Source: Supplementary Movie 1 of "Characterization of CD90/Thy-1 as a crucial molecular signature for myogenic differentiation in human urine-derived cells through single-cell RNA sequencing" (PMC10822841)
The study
The authors grow primary cells isolated from human urine (urine-derived cells, UDCs, thought to come from the kidney and/or upper urinary tract), introduce the muscle regulator gene MYOD1 to turn them into muscle-like cells, and ask why some UDC cultures form myotubes well and others poorly.

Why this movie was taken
An earlier study by others sorted UDCs into two types by shape, "rice-shaped" and "spindle-shaped", and reported different abilities for them. The authors filmed cultured UDCs from a healthy 30-year-old male donor to examine cell shape over time. The cells are described simply as cultured UDCs; no MYOD1 transduction or other treatment is stated for this movie. It is a single panel of greyscale transmitted-light images with no fluorescent marker, so brightness does not report any molecule. The frame interval, total duration and magnification are not given, and no clock is printed. A short white line at the top left appears to be a scale bar, but its length is not stated. The background lighting is uneven.

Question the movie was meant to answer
How do the shape and position of individual UDCs behave over time, and is shape a usable way to tell types of UDC apart?

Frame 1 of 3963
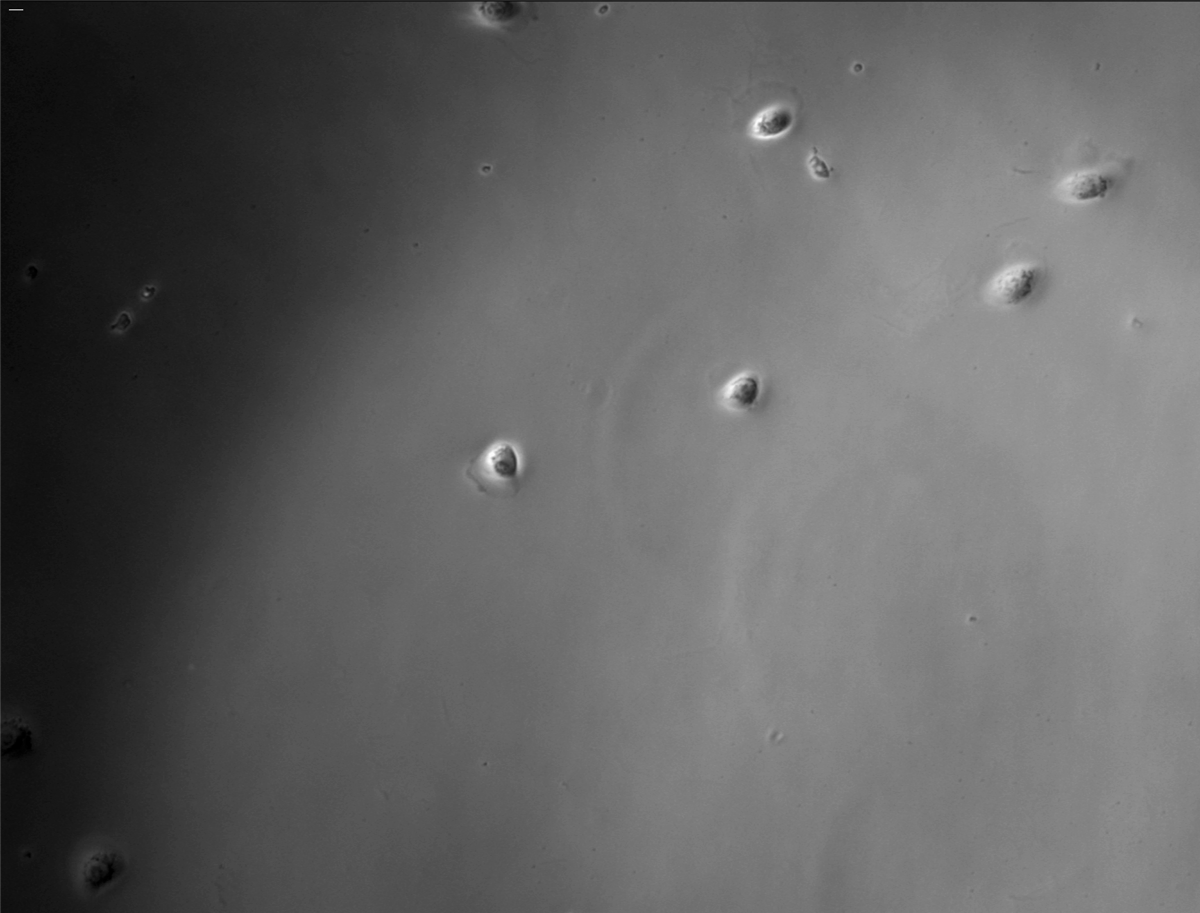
These are urine-derived cells, primary adherent cells shed into urine and thought to come from the lining of the kidney or upper urinary tract. In culture such cells generally grip the dish through integrin-based adhesions, push thin actin-rich lamellae forward and pull the cell body along with actomyosin contraction. Outline therefore depends partly on what a cell is doing: a broad lamella flattens it, strong polarity or a slow-releasing rear stretches it, and loss of adhesion or entry into mitosis rounds it. The movie asks whether "rice" and "spindle" shapes are lasting cell types or passing states of one cell.

The culture is very sparse, with about eight cells and no clear contacts between them, so each can probably spread and move with little constraint from neighbours. Most have a thick, compact, granular oval body, the granules probably being vesicles and other organelles. Several are not simply rounded: a thin, faint skirt extends from the cell nearest the right edge, and a folded-edged lamella flanks one side of the mid-field cell, so these are attached and at least partly spread. The small dark specks are probably debris or cell fragments. Sorted now, most cells would pass as "rice-shaped" and none as a clear spindle, but one frame cannot show whether that lasts, or whether any cell is moving.

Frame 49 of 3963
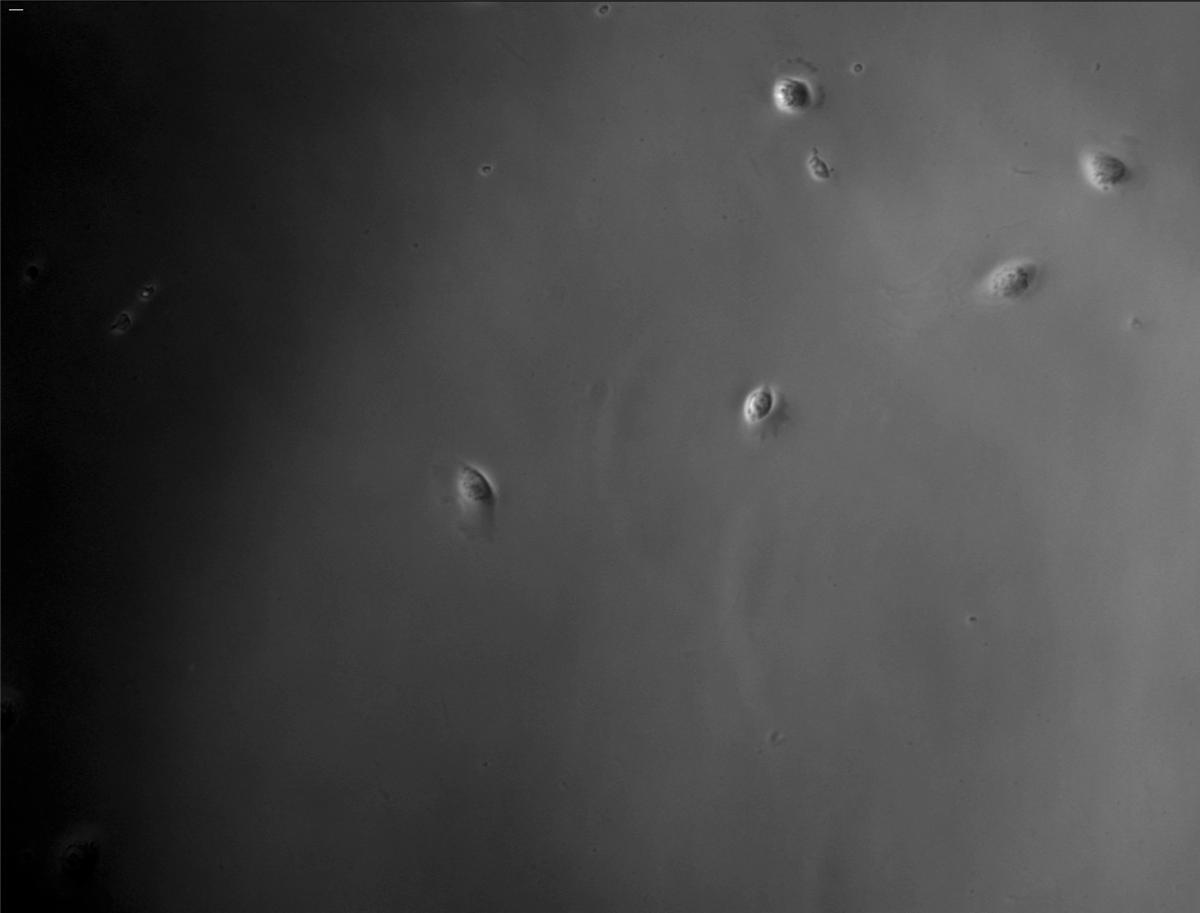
The cells are crawling, each on its own course. The small specks stay fixed, so this is not stage drift. The mid-field cell noted for its lamella has moved toward that side, and its body went from a compact, rounded form to a narrow, pointed lens, then filled out again above a broad, thin lamella. Its neighbour, compact at first, has put out a ragged-edged lamella on the side toward which it is shifting. The uppermost complete cell advanced behind a ruffled front while its oval body rounded up, and the cell at the top edge has left the field. Another, near the right edge, has hardly moved.

Protrusion leading the body fits actin-driven migration, with actomyosin pulling the rest forward. The scattered headings argue against a strong shared cue. Bodies probably lengthen or shorten as adhesion and tension shift, so for at least one cell the rice-to-spindle distinction is already blurring, though no long, stable spindle has appeared.

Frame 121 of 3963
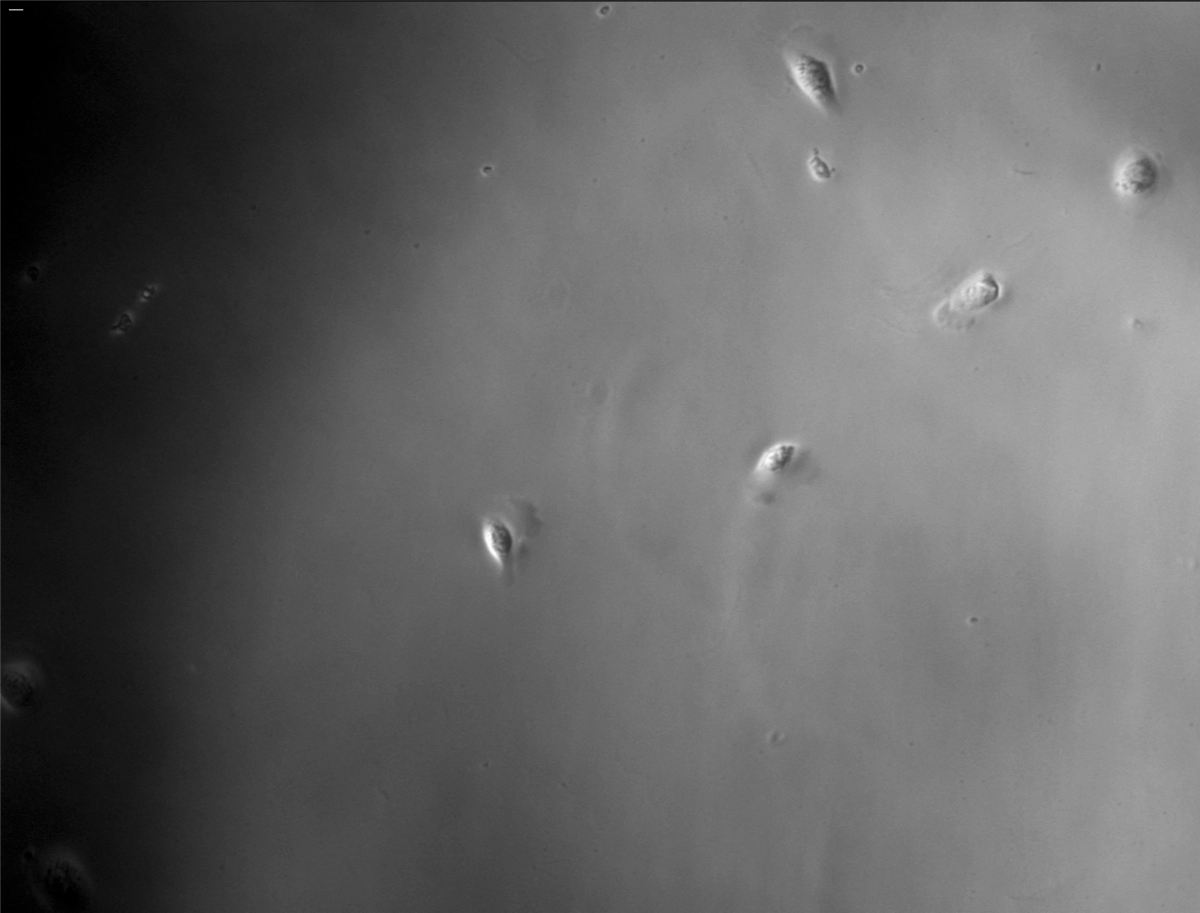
The cells keep crawling on separate courses and remodel their outlines as they go. The uppermost cell makes the clearest change: its rounded body elongated progressively into a tapered form, with a broad lamella at one end and a pointed tail at the other. That is the closest approach to a spindle so far, and it arose from a compact cell without division. Probably the front kept pulling while rear adhesions released slowly.

The mid-field cell turned. Its body went from a lens to nearly round, then lengthened again as its lamella reappeared on the opposite side, consistent with a collapsed front and a new site of actin assembly. Its neighbour advanced behind its lamella, alternating between narrow and fuller forms; the lamella now shows two separate patches. Nearer the right edge, one oval cell extended a process and moved its body into it, while another shifted outward and became rounder.

Shape therefore looks tied to migration state in several cells, although lasting differences between cells are not excluded.

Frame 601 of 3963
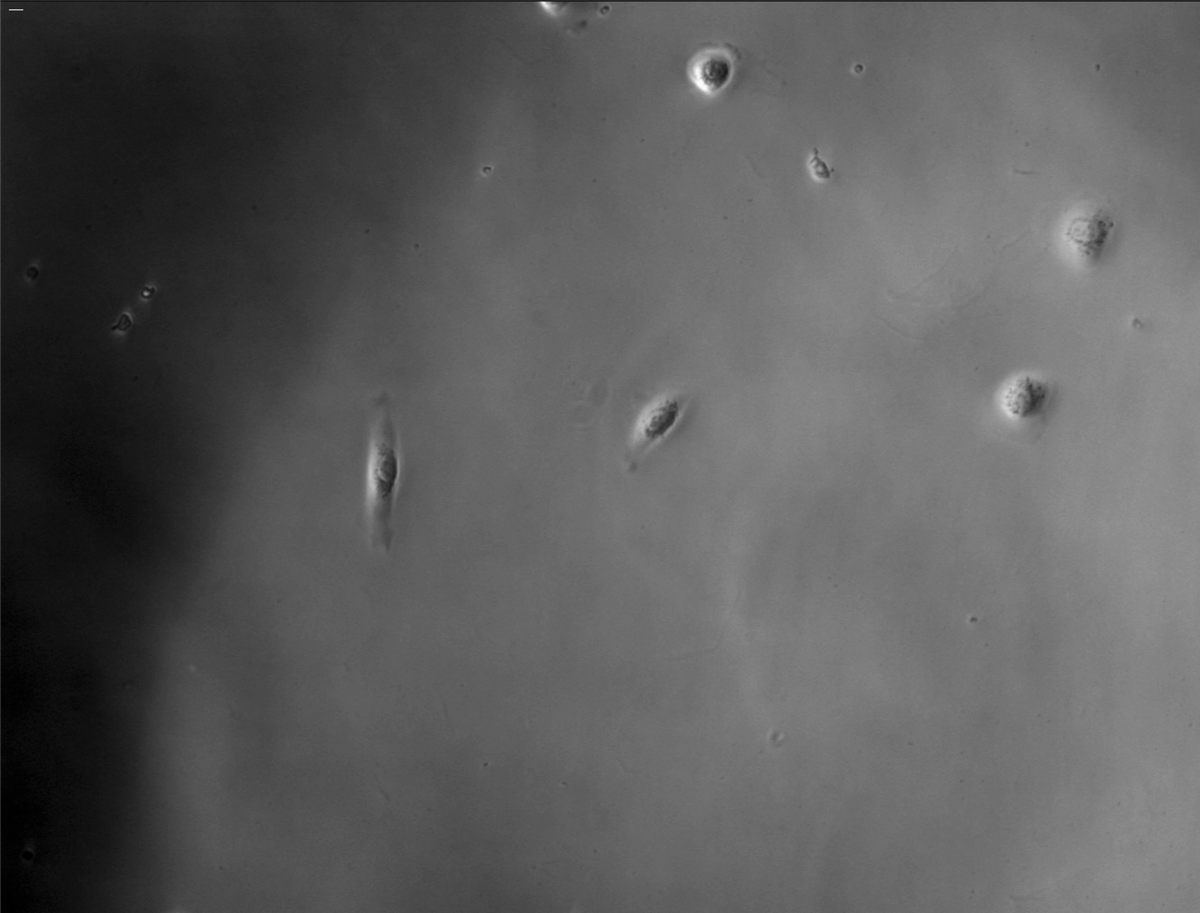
A compact cell has become a clear spindle without dividing. The mid-field cell turned again and crawled on as an oval or near-round body for most of the interval, then, late on, stretched into a long, narrow form with thin processes at opposite ends. Two competing fronts, or a front and a poorly releasing rear, probably hold the body under tension along one axis.

Its neighbour shows that elongation reverses: it narrowed behind a lamella, shortened into a pear-shaped body with a ragged protrusion, then tapered again. The uppermost cell went the other way, from tapered to round with a bright halo, which fits reduced adhesion or early mitosis, though no division is visible. Both right-hand cells also elongated or extended lamellae and are now compact again.

Cells keep crossing the field borders, the left-edge ones leaving and one appearing at the top. The same cells therefore pass between "rice" and "spindle", making a single-time shape label unreliable; how long the new spindle lasts is still open.

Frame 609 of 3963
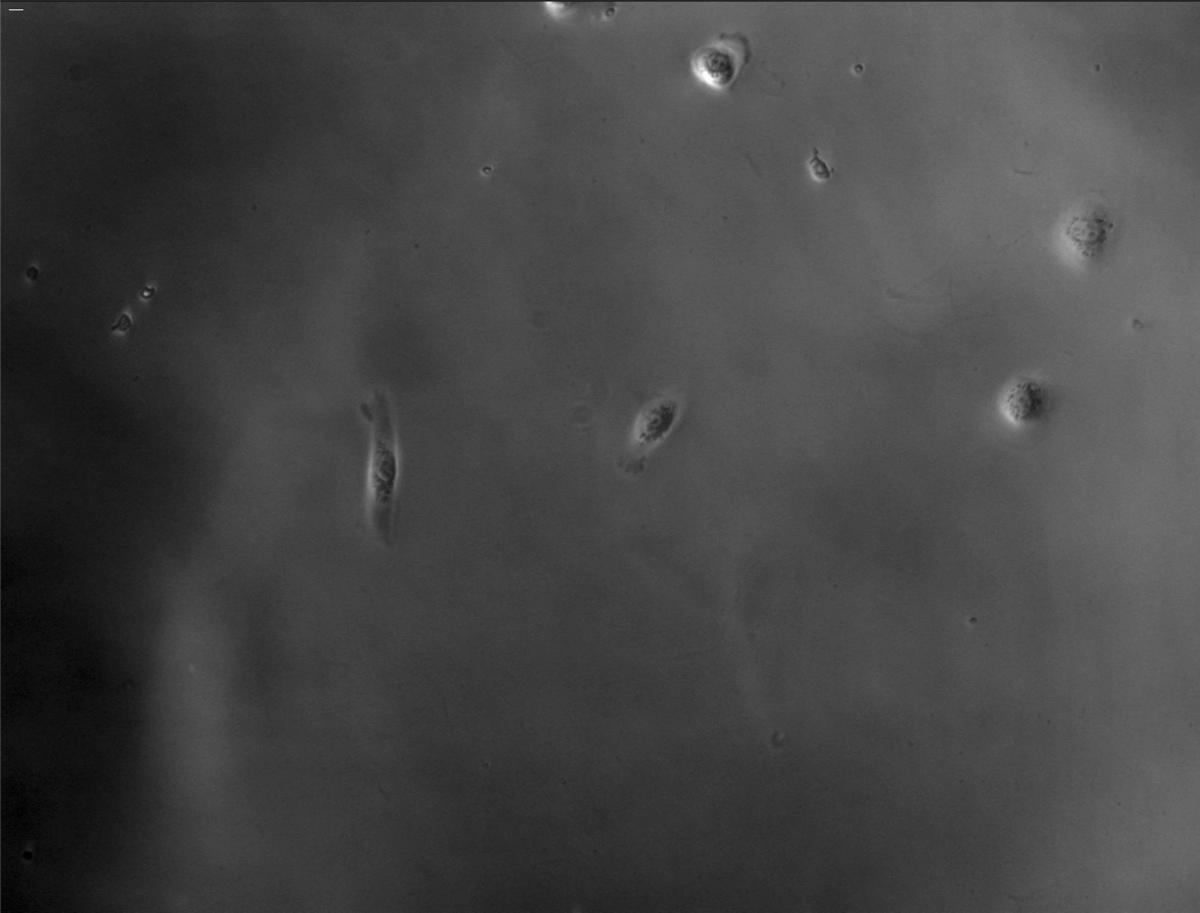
The spindle holds its shape over this short interval but remodels its ends. The upper process has grown a small side lobe, so its tip is now forked, while the opposite tip has drawn back slightly and the granular body has barely moved. New actin assembly at one end with retraction at the other probably means the two ends are competing and the upper one is gaining, though the body has not yet followed.

The neighbouring cell has widened its thin lower tip into a ragged lamella, and its body has shifted slightly that way and looks a little fuller, so protrusion again precedes a change in shape.

The uppermost round cell now shows a clearer, ruffled lamella along one side. This weakens the earlier suggestion of early mitosis: the cell is still attached and is probably starting to spread again. The two right-hand cells stay compact, with little net movement. Process tips thus change faster than whole-cell outline.

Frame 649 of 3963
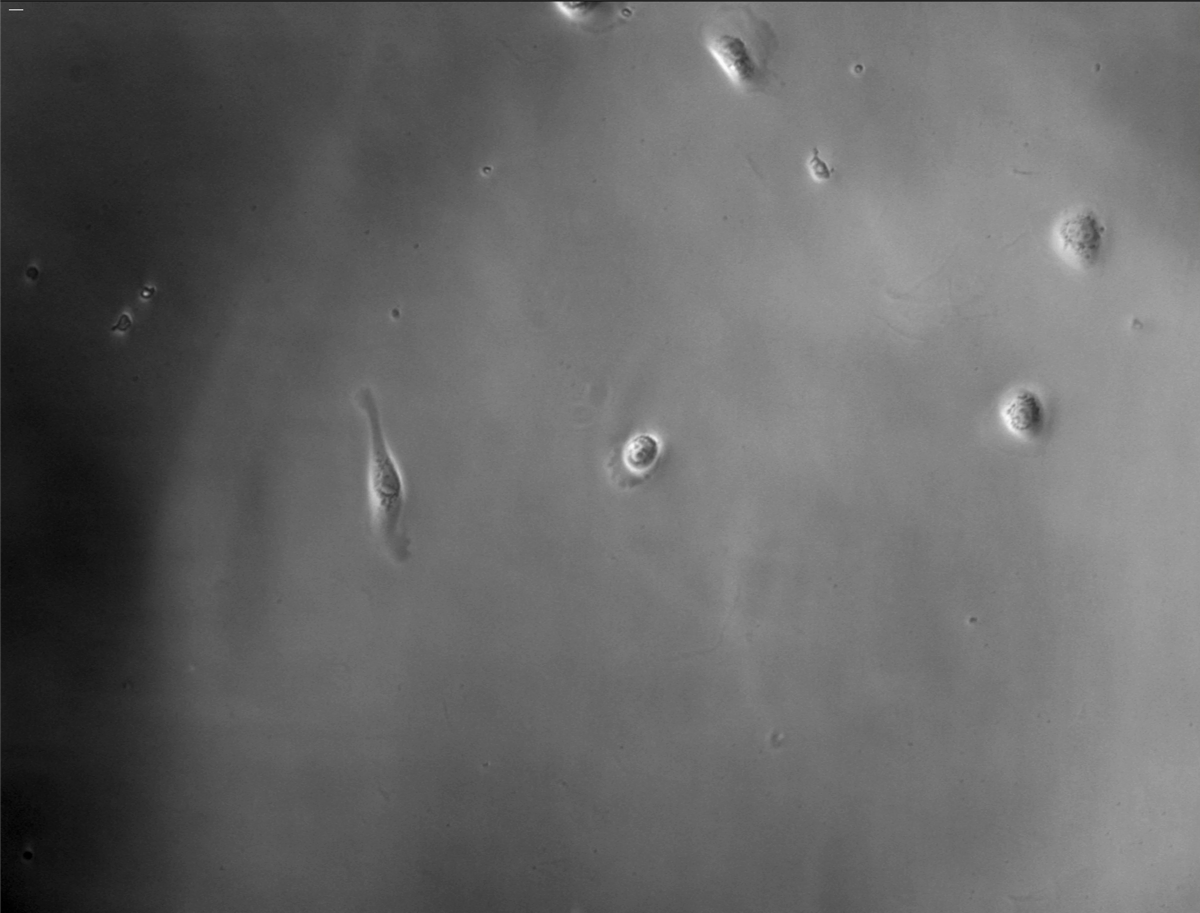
The spindle is resolving its tug-of-war in favour of the lower end, so my earlier guess that the upper end was gaining looks wrong. Its forked side lobe is lost early. The upper process then thins into a narrow tail with a small knob still holding at the tip, while the lower end pushes out a broader, ragged lamella and the granular body edges that way. Probably actin assembly now favours the lower front, and tension is drawing out a rear whose adhesions have not released, which keeps the cell long.

The neighbour does the opposite: its body moves into the lower lamella and, late in the interval, rounds up with a bright halo. The lamella remains as a skirt, so this looks more like contraction during migration than detachment, though early mitosis is not excluded.

The uppermost cell spreads a wide, thin lamella and its round body lengthens to an oval, supporting respreading rather than mitosis. The right-hand cells remain compact.

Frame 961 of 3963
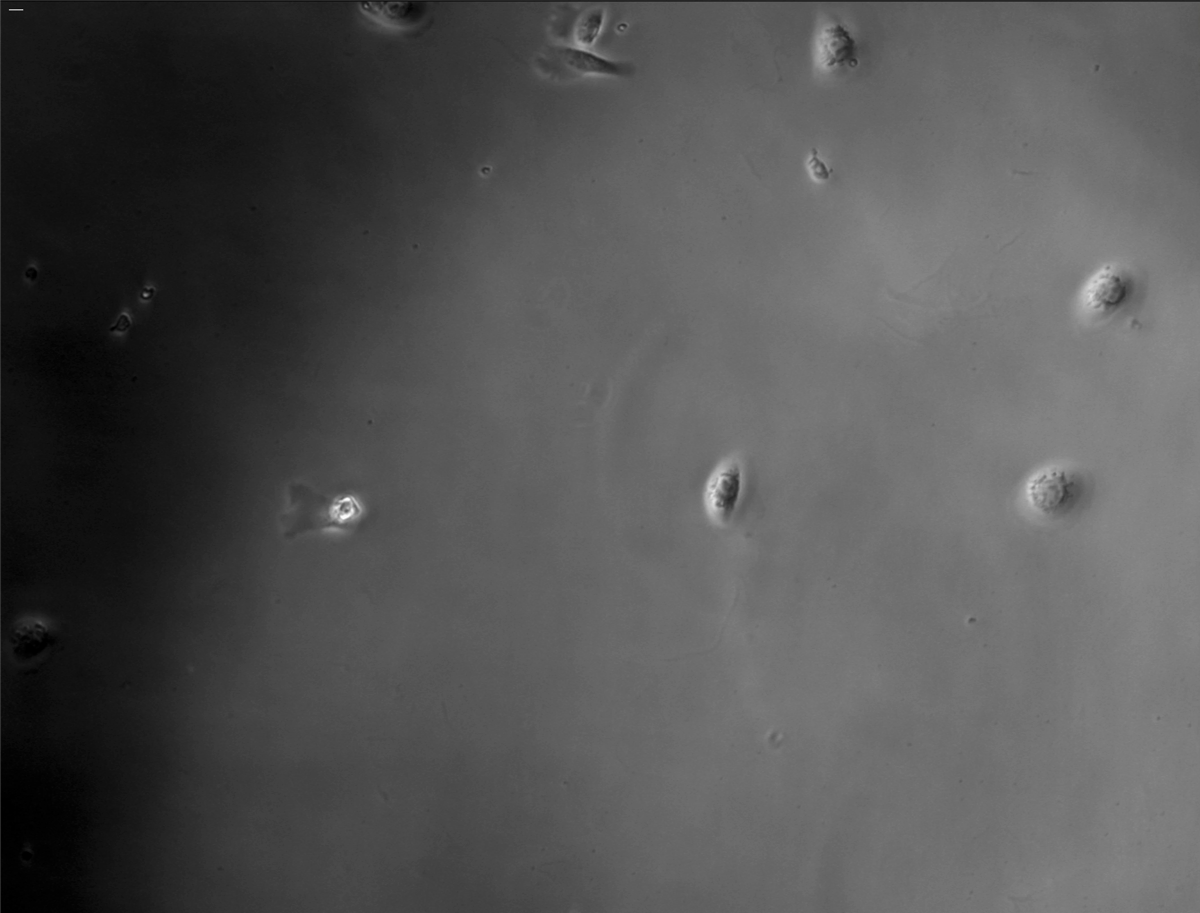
Two cells divide almost together, and one is the former spindle. The spindle cell first gives up its trailing tail: the thin process gathers into beads and breaks, leaving a small speck on the dish while the rest is drawn in, so the tip probably stayed adherent when tension parted the membrane. The cell becomes oval, then teardrop-shaped, then a bright-haloed sphere, and pinches into two bodies. The daughters soon overlap, one still round and bright, with a broad, ragged lamella spreading sideways from the pair. A spindle has therefore entered mitosis.

Near the top edge, a cell that has crawled in rounds up and splits over the same few frames. One daughter becomes oval, the other elongated with a fan-like lamella, so sisters differ in shape as they respread.

The former spindle's neighbour elongates, rounds and becomes a lens while moving away as one cell, which argues against the early mitosis I had left open. The upper right-hand cell stretches into a long spindle and shortens again, completing the cycle within the interval.

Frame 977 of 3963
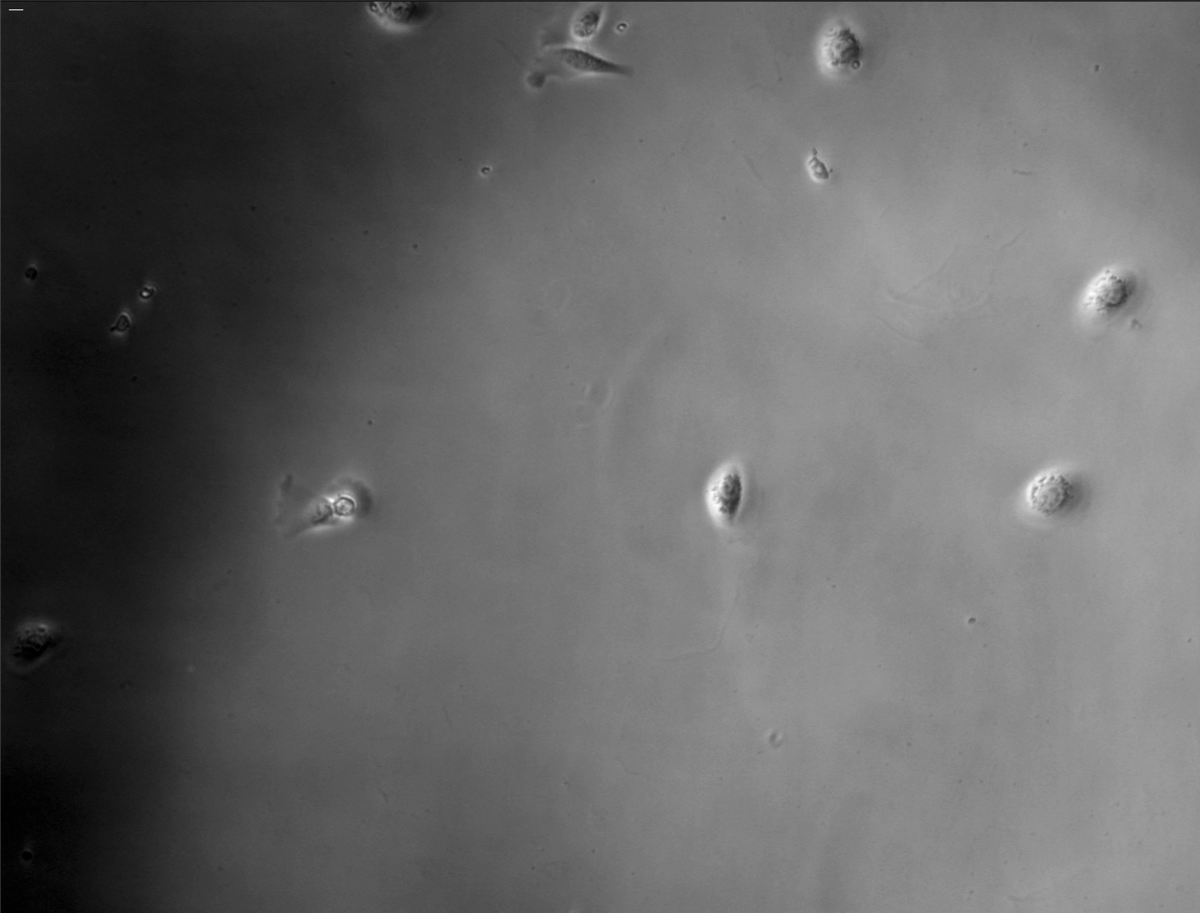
The former spindle's two daughters, still overlapping, are respreading on opposite sides. The ragged lamella remains on one side and a thin, curved skirt appears on the other, while the bright halo fades. Flattening would explain the dimmer halo: adhesion and actin assembly are probably winning over the contraction that rounded the cell for division. The clear ring beside a granular mass is probably the daughter that is still round lying against its flatter sister, so the two respread at different rates.

In the pair near the top edge, the elongated cell's fan narrows into a process ending in a dark knob, probably a collapsed lamella still adhering at its tip, leaving a more spindle-like outline. Its sister stays a compact oval.

The other cells barely change, so remodelling is local and unsynchronised, with these recently divided cells changing shape within a few frames.

